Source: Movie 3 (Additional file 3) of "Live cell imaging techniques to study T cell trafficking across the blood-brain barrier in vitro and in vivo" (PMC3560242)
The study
The authors describe live imaging methods for following T cells that interact with the blood-brain barrier, in a flow chamber and in mice with experimental autoimmune encephalomyelitis, an animal model of multiple sclerosis.

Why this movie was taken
It is used to score the behaviour of individual T cells over different recording times. CD4+ T cells (a PLP-specific Th1 line) are perfused over a monolayer of wild-type primary mouse brain microvascular endothelial cells stimulated with TNF-α. Single panel, 20x phase contrast, no fluorescence; T cells above the monolayer look bright, T cells beneath it dark. Low shear (0.1 or 0.2 dyne/cm2; the paper gives both) is raised to 1.5 dyne/cm2 at about 8 min, when the lower timer passes zero; the upper timer counts from the start. Flow is probably left to right (stated for Movie 1, same setup). Numbers on T cells in one frame are identification labels. 3 images per min for about 21 min; scale bar 50 µm.

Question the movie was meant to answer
What does each T cell do on the endothelium before and after the flow is increased?

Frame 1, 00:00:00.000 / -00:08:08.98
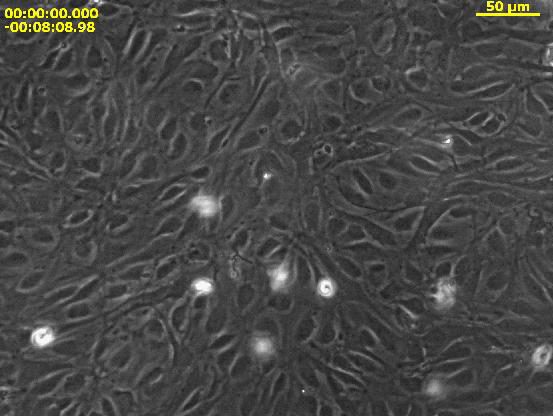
This is a model of the blood-brain barrier wall in inflammation. Primary brain microvascular endothelial cells form a confluent sheet of tightly packed, spindle-shaped to polygonal cells, and PLP-specific Th1 cells are perfused over it. From other work, TNF-α makes this endothelium display selectins and raise ICAM-1 and VCAM-1. T cells slow down on it, chemokine signals activate their integrins LFA-1 and α4β1, and they arrest. They then polarise and crawl, mainly on ICAM-1 and ICAM-2, often against the flow, until they find a site to cross. Low shear gives them time to bind. The later rise to 1.5 dyne/cm2 will test which bonds hold and what the attached cells do under more physiological drag.

The system is now at the very start of accumulation, about eight minutes before that rise. Only a handful of bright, mostly rounded cells lie over the sheet. Several are sharply defined and so probably close to the endothelial surface. Others are blurred, suggesting that they sit higher, perhaps still in suspension or loosely held. I see no clearly spread, crawling T cell and no convincing dark one beneath the endothelium. One frame cannot separate arrested cells from passing ones, or exclude bright dead cells or debris.

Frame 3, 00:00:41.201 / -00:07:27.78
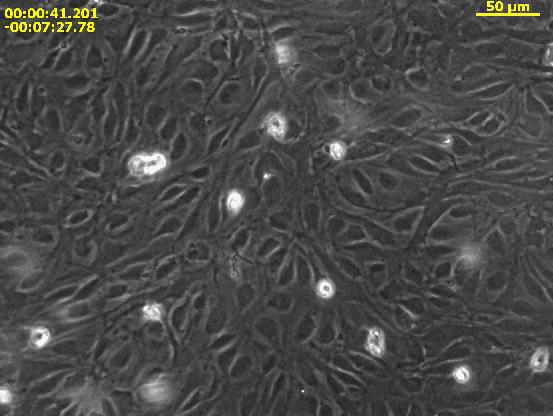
T cells are now being captured from the flow, and some have clearly arrested. The round cell near the centre of the monolayer and the cell at the downstream edge hold their places for all 41 s, and three newcomers in the lower half stay put for about the last 20 s. Such immobility under flow suggests integrin bonds, probably LFA-1 and α4β1 on ICAM-1 and VCAM-1, although the molecules are not seen here and low drag also allows weaker attachment.

Most of the blurred cells have gone, supporting the view that they were in suspension. One near the centre may instead have landed: a blurred cell is followed by a sharp one slightly downstream, which then shifts only about 7 µm in 20 s, consistent with slowing before arrest. At this sampling it could be a different cell.

Further sharp cells have just appeared upstream, including a closely apposed pair, but their arrest is untested. Attached cells remain bright and compact, with some elongating slightly; none has clearly crawled or crossed.

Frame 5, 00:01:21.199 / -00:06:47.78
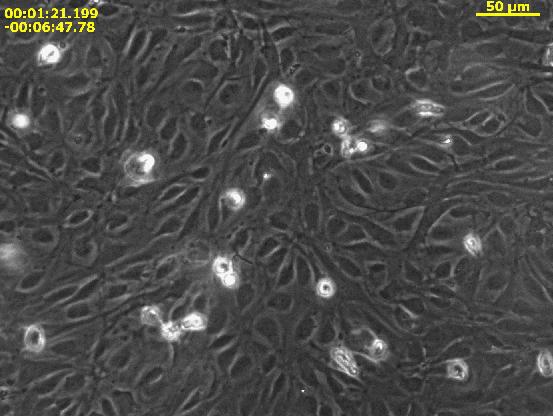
Capture now outpaces loss, and some arrested cells are starting to polarise and spread. Sharply focused T cells have roughly doubled in 40 s. New arrivals often sit against attached cells: one close pair appeared within a single 20 s interval and has since stayed, and two cells have joined a single cell upstream. This could reflect endothelial patches richer in adhesion molecules, capture by bound T cells, or arrival as clumps; the movie does not separate these.

The upstream pair noted earlier has held. One partner is now a broader, dimmer ring beside its still bright neighbour, consistent with flattening onto the endothelium, probably through actin-driven spreading on integrin ligands. Other cells have become oval or uneven in outline and shifted about 4–10 µm, some upstream and some downstream, so early crawling is possible but no directional preference is clear. The round central cell remains fixed. One cell at the upstream edge is gone, probably never firmly attached. No crossing is visible.

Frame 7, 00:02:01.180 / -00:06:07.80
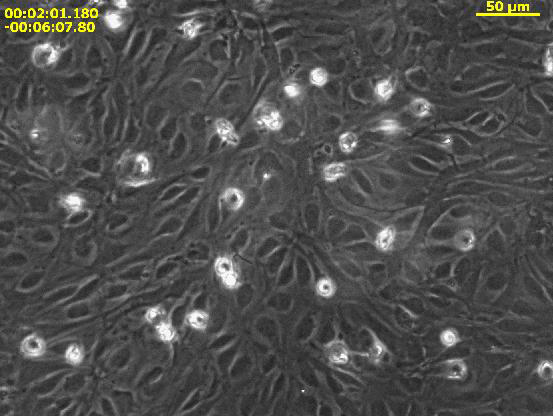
Capture still outpaces loss, while more attached cells are changing from compact to polarised or flattened. Roughly a third more sharply focused T cells now lie on the endothelium, and the newcomer near the centre has held its place for about 20 s. Some contacts remain weak: a bright cell above the centre and one near the upstream edge have gone, and a tight trio has broken up, leaving two separated cells that then held still. Nearness to other T cells therefore does not guarantee a stable bond.

The clearest shape change is an elongated cell in the lower half, which first rounded up with a short tail and then drew together toward its upstream end, shifting about 8 µm in 40 s. This fits front attachment with actomyosin retraction of the rear. A few others shifted about 5–6 µm upstream, hinting at early crawling against the presumed flow. Several cells now show dimmer bodies with dark centres, probably from flattening; bright rims persist, so crossing is not shown.

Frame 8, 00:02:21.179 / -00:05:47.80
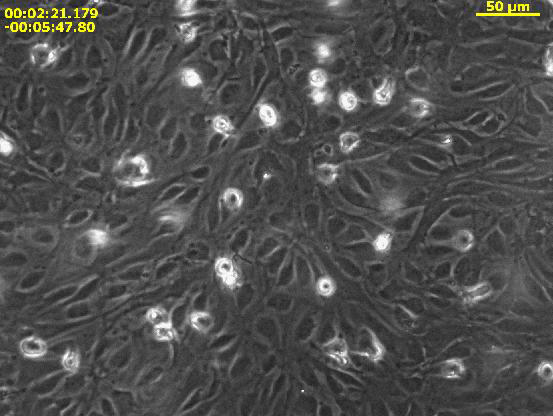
Spreading and polarisation now stand out more than net capture: new contacts only slightly outnumber losses, while several attached T cells change shape within 20 s. Two neighbours right of centre go from compact and bright to broader, dimmer, angular outlines with dark middles, and the lower one shifts about 5–6 µm upstream. Actin-driven spreading on integrin ligands probably brings these cells closer to the endothelium. Their bright edges persist, so this is not evidence of crossing. Another cell above them has extended a process, and a lower-field cell now has a bent, elongated outline.

Spreading is not uniform: a cell downstream of centre has become rounder and brighter, while the round central cells stay fixed. New sharp cells lie beside earlier arrivals in the upper half, though one may be a displaced neighbour. A round cell in the lower downstream region, among others, has gone, so some contacts remain reversible. The crowded pair above centre now appears as one oval cell, after either detachment or separation of a partner.

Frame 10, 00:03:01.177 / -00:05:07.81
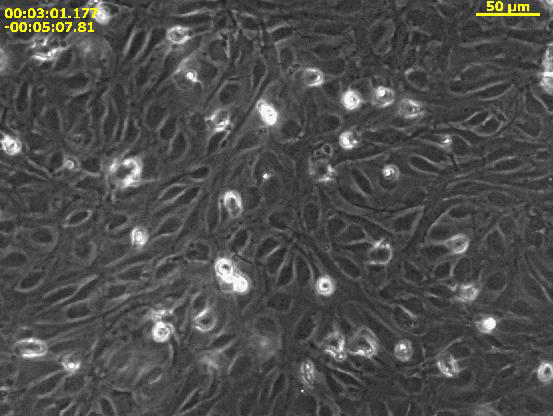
Several attached T cells now appear to be crawling, and upstream movement against the presumed flow is more consistent than before. At least five in the downstream half, including the formerly angular lower-field cell, have shifted about 4–9 µm that way in 40 s, while the round central cell and the endothelium stay fixed. Drag would push them the other way, so this fits active, actin-driven migration on integrin ligands.

Spreading can be fast. The bright compact cell right of centre is already dimmer after 20 s and then becomes angular, with short processes. A cell in the upper upstream region flattens into a faint, broad body with one bright spot; it could be starting to cross, but that is not shown. The cell that had extended a process rounds up again, so protrusions remain reversible.

Capture continues, with about five new sharp cells, but several contacts seen midway lasted under 40 s. In the central pair, one cell slid about 8 µm downstream beside its fixed partner.

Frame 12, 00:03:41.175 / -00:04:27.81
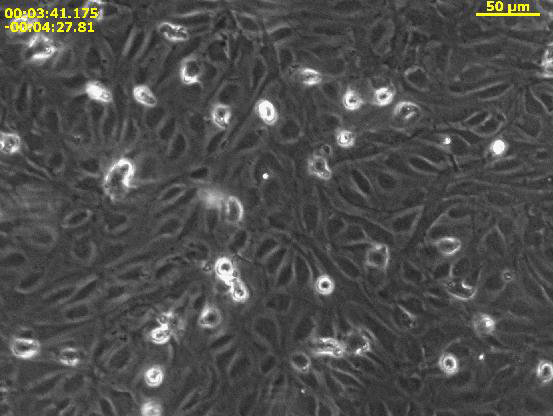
Crawling and shape change continue among attached cells, while newly captured ones still turn over quickly. The flattened cell upstream that I thought might be starting to cross has regained a bright, ring-like outline within 20 s, which weakens that reading and points to reversible spreading above the endothelium.

In the downstream half, one oval cell has moved about 6 µm upstream in 40 s, and several neighbours moved about 3–5 µm the same way. This supports active crawling against the presumed flow. A lower cell instead changes from an arc to a compact ring while staying within about 2 µm, so a T cell can reshape without travelling. The sliding partner in the central pair elongates and moves another few micrometres downstream, so direction is mixed.

Two downstream cells flatten, one from a compact bright body, the other into a dim body with a bright arc. That arc argues against complete crossing.

About five sharp newcomers have just appeared, their arrest untested. Two others, beside a broad upstream cell and the central pair, left those positions within about 20 s, and at least three earlier compact cells are gone, probably weakly bound.

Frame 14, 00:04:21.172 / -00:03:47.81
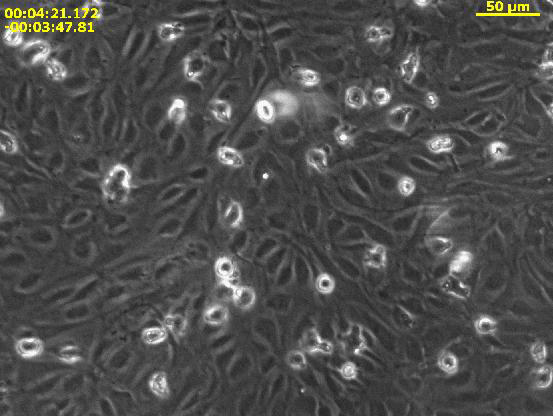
Capture has picked up again, although firm arrest still fails for many T cells. One arrival is caught landing left of centre: a blurred cell comes into focus within 20 s as a sharp oval about 5 µm away, as expected when bonds slow a cell and draw it onto the endothelium. Another newcomer, at the downstream edge, has held for 20 s. By contrast, two bright cells in the upper upstream region are gone within 20 s, and a round cell in the upper downstream region was present only briefly, so their bonds were weak.

Attached cells keep crawling. Two neighbours in the downstream half move about 5–7 µm upstream, while the sliding partner in the central pair rounds up about 7 µm farther downstream. A bright strand still runs between it and its fixed neighbour. It borders a dim, dark-centred shape wedged beside them, so it is more likely the edge of a third, flattened T cell than a tail.

Two lower cells are now branched and angular, suggesting actin-driven probing. One of the upstream-moving cells has a darker body, but bright edges remain, so crossing is unproven.

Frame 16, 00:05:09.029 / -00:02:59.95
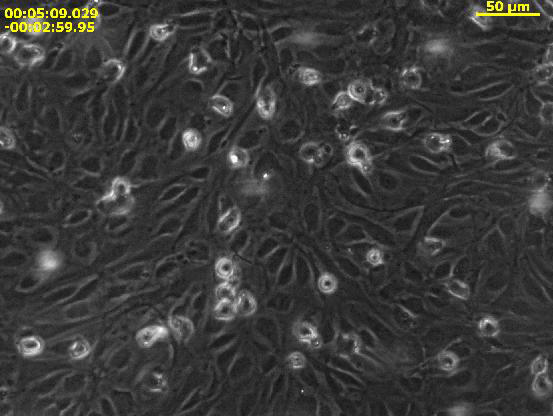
One attached T cell may now be entering the endothelium. Right of centre in the upper half, a bright ring with one bright spot dims over the first 20 s and then becomes a mostly dark body with small flecks, the contrast expected beneath the monolayer. Its change began before the whole image darkened and refocused at the end of this interval, so it is the best candidate; persistence would favour crossing over flattening.

A ring-shaped neighbour and a cell near the upper edge also lose brightness, but even the rim of fixed round cell 34 dims by about a fifth, so these could be optical. Upstream of the dark cell, another T cell dims as it moves against a small dark ring that has been part of the endothelium since the start, so that dark lobe is no sign of crossing.

Other cells still reshape reversibly. One branched cell right of centre rounds up again, while the bright oval above centre elongates and dims, probably spreading. In the central group, the flattened third cell now shows as a clear ring.

Capture remains unstable. Four bright cells disappear within 20 s, and two newcomers near the centre leave before this frame. One elongated newcomer holds nearby, becoming a ring with a short tail. Blurred cells show that supply from the flow continues.

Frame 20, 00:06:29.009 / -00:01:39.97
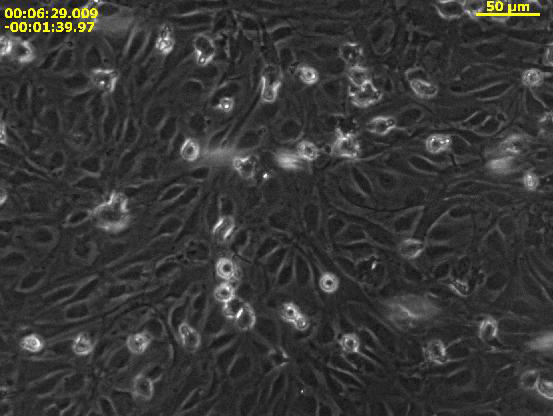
Sustained upstream crawling is now clear, and crossing is supported by persistence. The flecked cell right of centre in the upper half has stayed dark for the full 80 s, so it has probably slipped under the endothelium. Two more cells right of centre lose their bright rims and become dark bodies with small flecks: one gradually, shrinking to a small ring first, the other within 40 s and then for at least 40 s more. Both are probably entering too, although extreme flattening remains possible. The T cell beside the small endothelial ring and the ring-shaped one are bright again, so they had not crossed.

In the downstream half, one oval cell glides steadily about 17 µm upstream in 80 s, against the presumed drag. A cell with a small trailing knob covers about 19 µm obliquely upstream; the knob may be a uropod, the contractile rear of a polarised T cell, or a second, following cell. The endothelium and cell 34 stay fixed, so this is active migration, probably on ICAM-1 and ICAM-2, as known for this endothelium (PMC8121105).

Elsewhere, a branched cell rounds up, showing continued reversible spreading.

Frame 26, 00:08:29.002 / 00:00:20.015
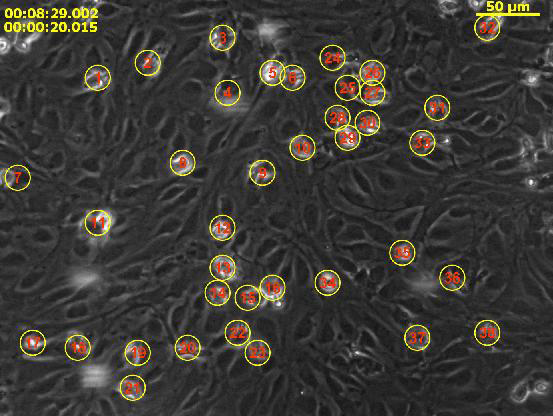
The T cells withstand the first roughly 20 s of higher shear. Thirty-eight now carry labels, and I see no clear stripping of established cells, although the shear rise falls in a 40 s gap between images and the labels hide many outlines. In similar assays the rise quickly detaches T cells that are not firmly bound (PMC11999694), so such resistance fits integrin bonds, probably LFA-1 and α4β1, already strengthened during the low-shear period. Blurred passing cells show that supply continues.

Crossing had clearly begun under low shear. Cell 4 changed from a compact body with a bright spot into a dark, elongated, branched one for about 40 s before the rise. In the lower field, a round cell shrank to a small bright cluster above a spreading dark patch by then, and almost all its brightness is now gone. The earlier dark, flecked bodies right of centre also persisted, one now labelled 36. Higher shear therefore did not trigger this.

Crawling persists. Cell 16, with its trailing knob, travels about 24 µm obliquely upstream in 2 min. Cell 37 moves about 18 µm upstream, roughly half of it in the last 40 s spanning the rise, while cell 3 drifts downstream and round cell 34 stays fixed.

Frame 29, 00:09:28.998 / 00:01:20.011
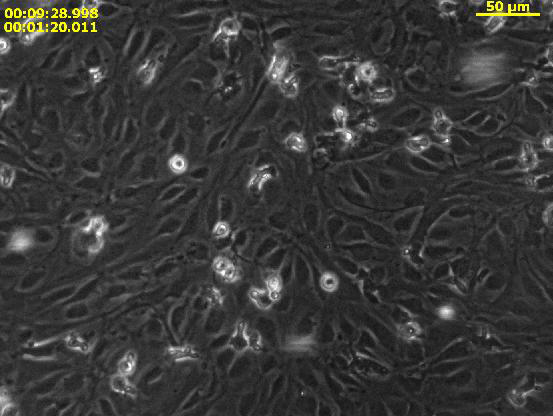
The attached T cells keep resisting the higher shear. Essentially every cell recognisable just before the rise is still within a few micrometres of its place, so crossing, not detachment, is what removes bright cells now.

Cell 35 gives the clearest sequence. A broad bright cell before the rise, it narrows to a small ring and then a bright dot within about a minute, while a dark lobe grows from its downstream side; this is what a cell draining through a small opening should look like. Cell 38 likewise shrinks to flecks over a dark patch, and cell 17 fades to almost nothing beside a dark streak. Cell 1 is reduced to a small bright remnant, cell 12 is starting to shrink, and the lower lobe of cell 11 loses much of its rim. Cell 4 remains dark.

Cell 8, crescent-shaped before the rise, is now round and still, so higher drag may have made it lose polarity. Its brightness and that of cell 34 rule out focus as the general cause of darkening.

Cells 10, 21 and 37 move roughly 3–6 µm upstream in 40 s, so crawling continues against the greater drag. Blurred passing cells leave no clear new firm arrest.

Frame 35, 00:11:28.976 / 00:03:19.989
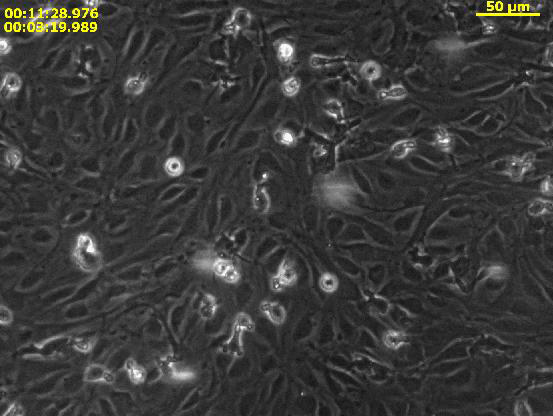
Crossing is now prominent, and cell 12 gives another clear example. Just upstream of the central pair's upper side, this bright round cell shrinks over about 60 s to a faint small ring beside a dark patch. It is then replaced by a dark, branched body that persists for the last 40 s. This fits its upper part draining through a small opening into protrusions spreading under the endothelium. Cell 35 has lost its last bright dot and stays dark.

The small bright remnant in the upper upstream region, probably cell 1, and a cell right of centre in the upper half also give way to dark, branched bodies. A flattened lower-field cell may be following. Whether the route is between or through endothelial cells is not visible. Cell 11's lower lobe has regained a bright outline, so it had only flattened or probed.

Other cells still crawl on top: two in the downstream half move about 12 µm upstream, one near the centre stretches across the flow past a bright speck that has been fixed there since the start, and another heads downstream. Cells 8 and 34 stay round. I see no clear detachment by shear; blurred cells keep passing.

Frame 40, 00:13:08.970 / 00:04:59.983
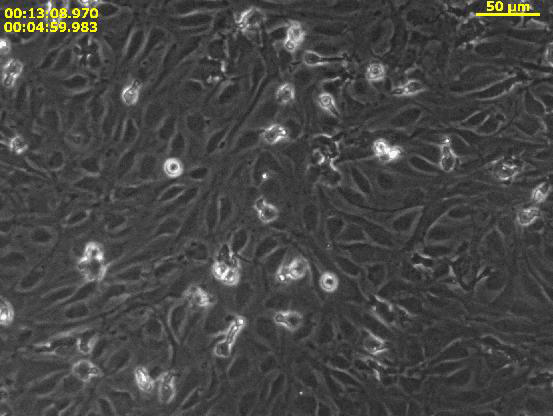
T cells that appear to have crossed stay motile, as is usual beneath endothelium in other work (PMC11999694). Right of centre in the upper half, the dark cell pulls in its long straight arms within about 40 s and becomes a cluster of rounded lobes, probably by actin remodelling. The other dark, branched bodies persist for the full 100 s, favouring crossing over brief flattening. A lower-field cell may be next: it glides about 15 µm upstream, then loses its bright rim in the last 20 s.

Capture is still possible under higher shear. A bright newcomer pauses at the dark cell, smeared downstream as if slipping during the exposure, and 20 s later one sits about 30 µm downstream against an attached T cell, holding for 20 s. If it is the same cell, an early bond failed and a neighbour helped catch it.

Above centre, a compact cell spreads and moves about 9 µm upstream; another below centre drifts downstream. The cell that had stretched past the fixed speck near the centre moves clear of it. Cells 8 and 34 remain round.

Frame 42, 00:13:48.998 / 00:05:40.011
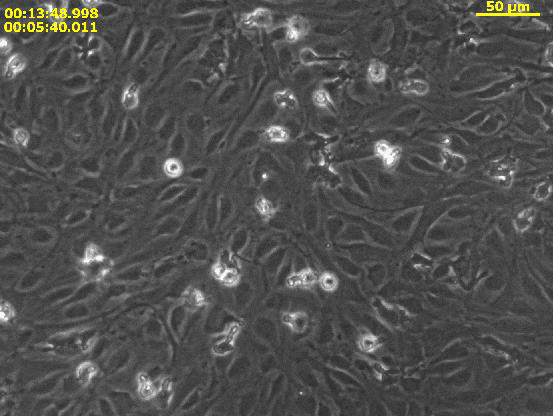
Crossing appears to continue, with several T cells caught partway and at least one going back. Near the downstream edge a bright-outlined cell becomes dark, angular and flecked. In the lower upstream region, the downstream member of a close pair breaks into dark lobes, and another cell darkens and spreads while its upper part stays bright, as expected if one part is already under the endothelium. All need persistence to separate crossing from flattening. By contrast, a dim, flecked cell in the lower downstream field, probably my "next" candidate, rounds up into a bright ring in the last 20 s, so it had probably only flattened or probed.

Crawling is now partly downstream. Beside cell 34, a cell stretches along the flow, moves about 8 µm and touches it, a small bead at its rear; one below moves about 6 µm. Cell 34 does not budge, so drag alone is an incomplete explanation.

The newcomer held by an attached neighbour stays another 40 s, supporting firm capture. The large dark cell keeps remodelling, its lobes now finer.

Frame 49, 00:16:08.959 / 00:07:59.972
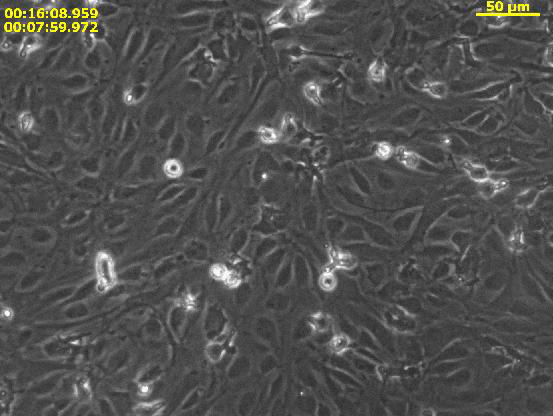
Two more crossings proceed while the T cells above the endothelium crawl actively in different directions. Just below the fixed central speck, a bright cell shrinks to a small ring within about a minute, then gives way to a dark, irregular body. In the upper upstream field, cell 2, until now a crawling cell with a bright rim, stops; over the last 40–60 s a dark lobe grows from its downstream side while its bright part shrinks to a dot. Both fit cells draining through an opening. Right of centre, a dark, flecked cell loses most of its remaining bright edge while shifting about 10 µm upstream, so it probably migrates beneath the endothelium.

Drag does not dictate crawling on top: two lower-field cells converge, one about 18 µm downstream and the other about 22 µm upstream. In other endothelium T cells also go from mainly upstream to more random migration, partly because upstream crawlers cross sooner (PMC6527389). The cell touching cell 34 climbs around it and branches out on its far side.

The probable newcomer holds after its neighbour crawls off downstream, suggesting bonds of its own. The spread cell upstream and the angular one near the downstream edge are bright-rimmed again, so they had probably only probed or flattened.

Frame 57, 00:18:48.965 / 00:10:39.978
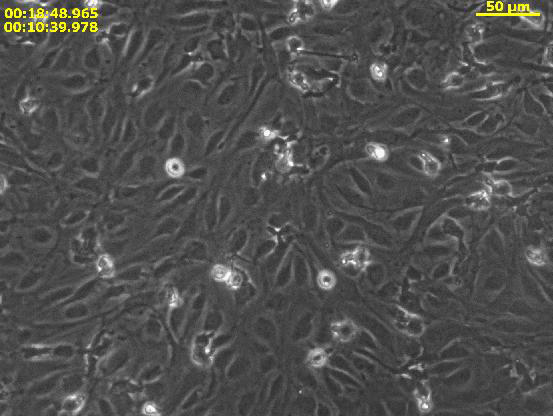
Crossing continues late under high shear, with one T cell finishing and another caught partway. Cell 2's bright dot fades over about two minutes and is gone, leaving only a dark, elongated body; with the dark lobe already present before, its passage took roughly three minutes. Crossing of brain endothelium takes at least 3–5 min in other work (PMC11999694). In the upstream half, a long bright cell shortens to a small bright body over about 160 s, while a dark, flecked patch appears just upstream after about 60–80 s and then persists, as if cytoplasm were pushing beneath the endothelium. In the upper field, another cell keeps a bright upstream end while a dark, angular part extends downstream, perhaps also entering. The dark cell below the central speck remains dark while contracting and shifting about 15 µm, supporting movement beneath the monolayer.

On top, direction still varies: the two converging lower-field cells meet, then pass each other, one moving about 20 µm downstream and the other about 19 µm upstream. The cell branching around cell 34 frees itself downstream, so that contact was temporary. The probable newcomer becomes oval, suggesting polarisation after firm arrest. Cells 8 and 34 stay round.

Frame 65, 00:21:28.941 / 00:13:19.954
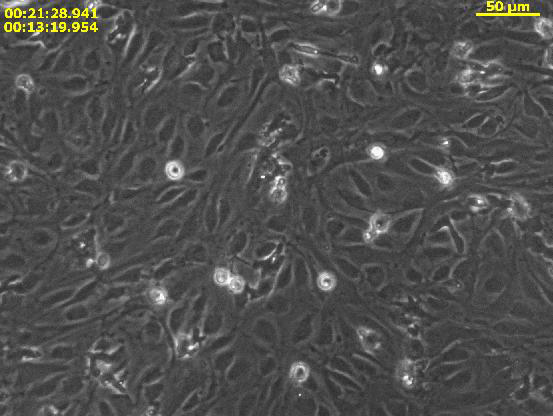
Crossing, crawling and probing all continue 13 min into high shear. Above the central speck, a small bright body fades mainly over the last minute, leaving a dark, flecked patch; this fits a cell finishing its passage beneath the endothelium, but one or two images cannot exclude flattening. The upstream cell caught partway dwindles to a dim ring beside its persistent dark patch, so crossing looks advanced but incomplete. The dark cell farther below the speck stretches into a long, streaked body, supporting motility beneath the monolayer.

On top, a cell beside cell 34 elongates across the flow and migrates about 35 µm, trailing a narrow rear that is probably a contracting uropod. The two lower-field cells keep separating, each by nearly 20 µm, so drag does not set direction. My upper-field entry candidate is weakened: its bright part rounds up upstream, suggesting retraction or a separate dark cell.

The probable newcomer is round again, so its polarisation did not last. Cell 34 has held throughout without visible polarisation. Cell 8 differs: it had been polarised before the shear rise and has stayed round and attached since.

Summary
This is a model of the inflamed blood-brain barrier, in which flowing Th1 cells bind brain endothelium, crawl and may cross it. The adhesion molecules are not visible; from other work, LFA-1 and α4β1 on ICAM-1 and VCAM-1 mediate arrest (PMC8121105).

At 0:00 only a few T cells lay over the endothelium. Under low shear, capture soon outpaced loss (about 0:41–2:21), although many contacts failed within 20–40 s. Attached cells polarised and spread, and by 3:01–6:29 several crawled against the presumed flow. One cell turned dark at 5:09 and stayed so; others followed by 6:29 and 7:49, so higher shear was not required to start crossing. I saw no clear stripping after about 8:09: essentially every attached cell recognisable at 7:49 was still nearby at 8:49. In comparable assays the rise does detach weakly bound cells (PMC11999694). Crossing was prominent from 8:49 to 11:29, and further cells followed until 21:29, while cells above crawled in varied directions. New firm capture became rare but did not stop.

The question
Partly answered. Before the shear rise, T cells arrested or were lost, spread, probed reversibly and crawled, often upstream (2:21, 6:29), and several probably crossed (5:09–7:49). Afterwards, established cells held, some crawled upstream or downstream, a few stayed round, and more probably crossed. The clearest sequences are cells 35 (8:29–9:49), 12 (9:09–11:29) and 2 (15:29–18:49): each bright body shrinks to a small ring or dot beside a growing dark body that persists.

I cannot give a complete fate for every cell: labels hide outlines at one time, images are 20 s apart with longer gaps around 4:41–5:09 and 7:49–8:29, brightness and focus change at 5:09, cells touch or leave the field, and flattening resembles crossing. More crossing after the rise may reflect time rather than shear.

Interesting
1. Cell 34 stays attached and round from 0:00 to 21:29, even while another T cell crawls around it. Cell 8 instead loses a crescent shape between 7:49 and 8:49, across the shear rise, and then stays round. Arrest may therefore be separable from polarisation, or the cells may be unhealthy. The behaviour is certain, its cause unknown. A viability dye with calcium or actin imaging would help.

2. Several T cells darken and then regain bright rims (for example at 13:49 and by 16:09). They may probe and abandon crossing sites, as protrusion and retraction before crossing is known elsewhere (PMC11999694), or merely flatten. The reversal is fairly certain, its meaning is not. Confocal imaging with labelled T-cell and endothelial membranes would distinguish these, and show the crossing route.

3. Two neighbouring T cells crawl in opposite directions under high shear (16:09–21:29), so drag alone does not set direction. Upstream bias is clearer early than late; in other endothelium such a change arises partly because upstream crawlers cross sooner, and surfaces with only VCAM-1 favour downstream crawling (PMC6527389). I am confident of the movement, not the cause. Tracking with ICAM-1 imaging, integrin blockade and reversed flow would test it.

